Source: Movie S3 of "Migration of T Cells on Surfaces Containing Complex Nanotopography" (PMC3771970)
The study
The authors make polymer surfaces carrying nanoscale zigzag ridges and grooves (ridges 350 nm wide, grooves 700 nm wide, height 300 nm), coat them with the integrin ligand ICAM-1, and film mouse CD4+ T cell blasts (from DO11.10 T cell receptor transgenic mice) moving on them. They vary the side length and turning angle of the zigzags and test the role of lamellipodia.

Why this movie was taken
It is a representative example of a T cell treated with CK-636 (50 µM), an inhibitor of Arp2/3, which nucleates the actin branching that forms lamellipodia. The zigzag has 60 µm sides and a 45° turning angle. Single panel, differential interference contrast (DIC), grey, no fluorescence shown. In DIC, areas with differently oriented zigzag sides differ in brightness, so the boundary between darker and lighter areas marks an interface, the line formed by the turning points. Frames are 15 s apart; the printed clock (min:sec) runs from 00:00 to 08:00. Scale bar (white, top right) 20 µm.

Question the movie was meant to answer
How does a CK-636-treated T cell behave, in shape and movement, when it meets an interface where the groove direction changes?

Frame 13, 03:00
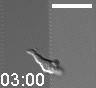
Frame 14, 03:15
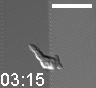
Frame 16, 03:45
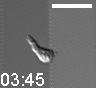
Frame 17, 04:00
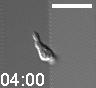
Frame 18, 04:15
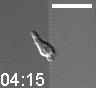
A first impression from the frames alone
The 'failed crossing' may be a slow hairpin turn: the body retraces its outward path along the interface without a front-rear swap. Seen: the granular body runs along the interface one way until about 03:00, then returns roughly 20 µm by about 06:15. The mean return speed (about 7 µm/min) is close to the outward crawl, and the narrow tail stays on the original side. Follows from geometry: 60 µm sides with neighbouring interfaces about 23 µm apart put each side about 22-23° from the line, so adjoining sides meet in a sharp V. If the original grooves tilt the way the cell first travelled, following the new grooves away from the line needs an almost complete reversal along it. Inference: the return could be contact guidance around a sharp corner, carried out slowly by a cell with weakened lamellipodia, and not only recoil after lost adhesion. Against this, the 06:00 lobe points well away from a 23° groove direction and the body never leaves the line.

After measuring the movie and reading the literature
Stalled T cell backs up, probably no hairpin
One drug-treated T cell stuck where the groove direction changes does back up about 20 µm along the line, but the grooves probably tilt the wrong way for this to be a turn steered by them, so a cell pulling back and swinging round its tail fits somewhat better.

A T cell with weakened lamellipodia reaches the line where groove direction changes, then goes back. The first reader asked whether this is a slow hairpin steered by the far grooves. Two tests this needs could not be done: direct imaging of groove tilt, and a second treated cell.

The movement is real in the one treated cell shown. The body travels 21.5 µm along the line by 03:00 and returns 20.7 µm by 06:15, at 7.1 and 6.4 µm/min. The dotted interface moves no more than 0.14 µm, so the stage did not produce it. The tail stays on its side and there is no front-rear swap. It is not one smooth turn: the cell backs up, pauses for over a minute, then swings about its tail, covering two thirds of the return in 05:00-06:00. The tail tip retreats about 12 µm and the cell blurs at 06:00-06:15.

The hairpin needs grooves on the first side to tilt the way the cell first moved. The sharp-corner geometry is right: interface spacing and SEM give sides about 22 degrees from the line. The sign of tilt is the problem. Faint stripes in Fig. 6A at first support the hairpin. Yet grooves this fine exceed the image's sampling limit, and a simulation shows visible stripes should be mirror-tilted at 34-36 degrees with about 2.7 pixel spacing. By eye the printed stripes match that. The cell then met an inverted V, where going on down the far side needed no reversal.

Evidence from cells does not settle it. This cell's own first leg, and two moving cells in S2, lean against my tilt. The untreated S1 cell leans weakly for it, but it runs almost straight across the dark side and is cut by the field edge. So the case rests on an eye measurement of aliased stripes, and I leave the hairpin at about 0.18.

Retraction of unstable protrusions and pivoting of a loosely held cell fits better; this is inferred, since adhesion was not imaged. Arp2/3-inhibited epithelial cells make poorly adherent pseudopods that collapse. Spontaneous reversal by a weakly guided cell remains about as likely as the hairpin.

The paper prints this cell in Fig. 6A as 'trapped' with minimal net translocation, does not describe the return, and already draws along-line reversal for crossing cells in Fig. 2A. What is left is modest: one trapped cell moved 20 µm backwards.

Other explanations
1. Slow hairpin contact guidance (first reader): about 0.18. For: the sharp V geometry is right; Fig. 2A draws reversal of along-line travel on crossing a V; this cell's first leg and the S2 dark-side cell fit '\' grooves on the dark side. Against: aliasing result for groove tilt; body never leaves the line; stepwise motion; axis at 06:00 about 70 degrees from the line, far from 22. S1 is weak evidence against: same cell shading, the untreated cell moves '\' at about 50 degrees from the line on the light side, then almost straight across the dark side (12 µm across, only 1.2 µm back, frames 4-6) before the field edge cuts it, which hints at light '\' and dark '/', but neither leg follows 22 degree grooves. The rival revives if Fig. 6A was made from finer-sampled data. 2. Spontaneous change of direction by a weakly guided cell: about 0.19. For: the source calls T cell motion on straight grooves near a biased random walk; the cells I could measure follow grooves poorly. Against: it begins while the front is over the line. 3. Drift or local flow: about 0.03. Drift excluded to 0.14 µm; 1% agarose was in the medium, but no free particle beside this cell tests local flow.

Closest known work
Nearest: PMC3771970 (source, opened): same cell, classed trapped; left as new is only that it travels back about 20 µm and pivots. PMC4072770 (passages opened): Arp2/3-inhibited MCF10A epithelial cells make large unstable, poorly adherent pseudopods that extend then retract rapidly, with about 8-fold fewer nascent adhesions; same kind of protrusion failure, different cell, slower, no grooves. PMC7028084 (passages opened): Arp3 knock-down cytotoxic T cells bleb at the leading edge and explore less; genetic, no grooves or interface. PMC5599526 (passages opened): CK636 T cells at 5 µm ramps slow but largely keep their direction; a different structure, and it does not show backing up. PMC8595366 (abstract only): strongly polarised HL60 rears resist reversal; not topography.

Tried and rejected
Groove direction from the movie itself: Fourier peaks are symmetric because of 8-pixel codec blocks, so the sign cannot be read; the hatched block at 08:00 is a codec checkerboard. S2 cell axes as a groove-direction test: mixed, a few repeated cells, and partly against my tilt (dark-side edge cell '\'; one moving light-side cell '/'; one stationary light-side cell '\' 25-38 degrees in most later frames). Stage drift rejected. S1 frame 1 segmentation is contaminated and frames 7-9 are cut by the field edge, so its tracked reversal is only 1.2 µm; my earlier wording of S1 as independent support was too strong. Not run, tool calls exhausted: a numerical fit of the stripes in Fig. 6A (figure files are not in the sandbox).

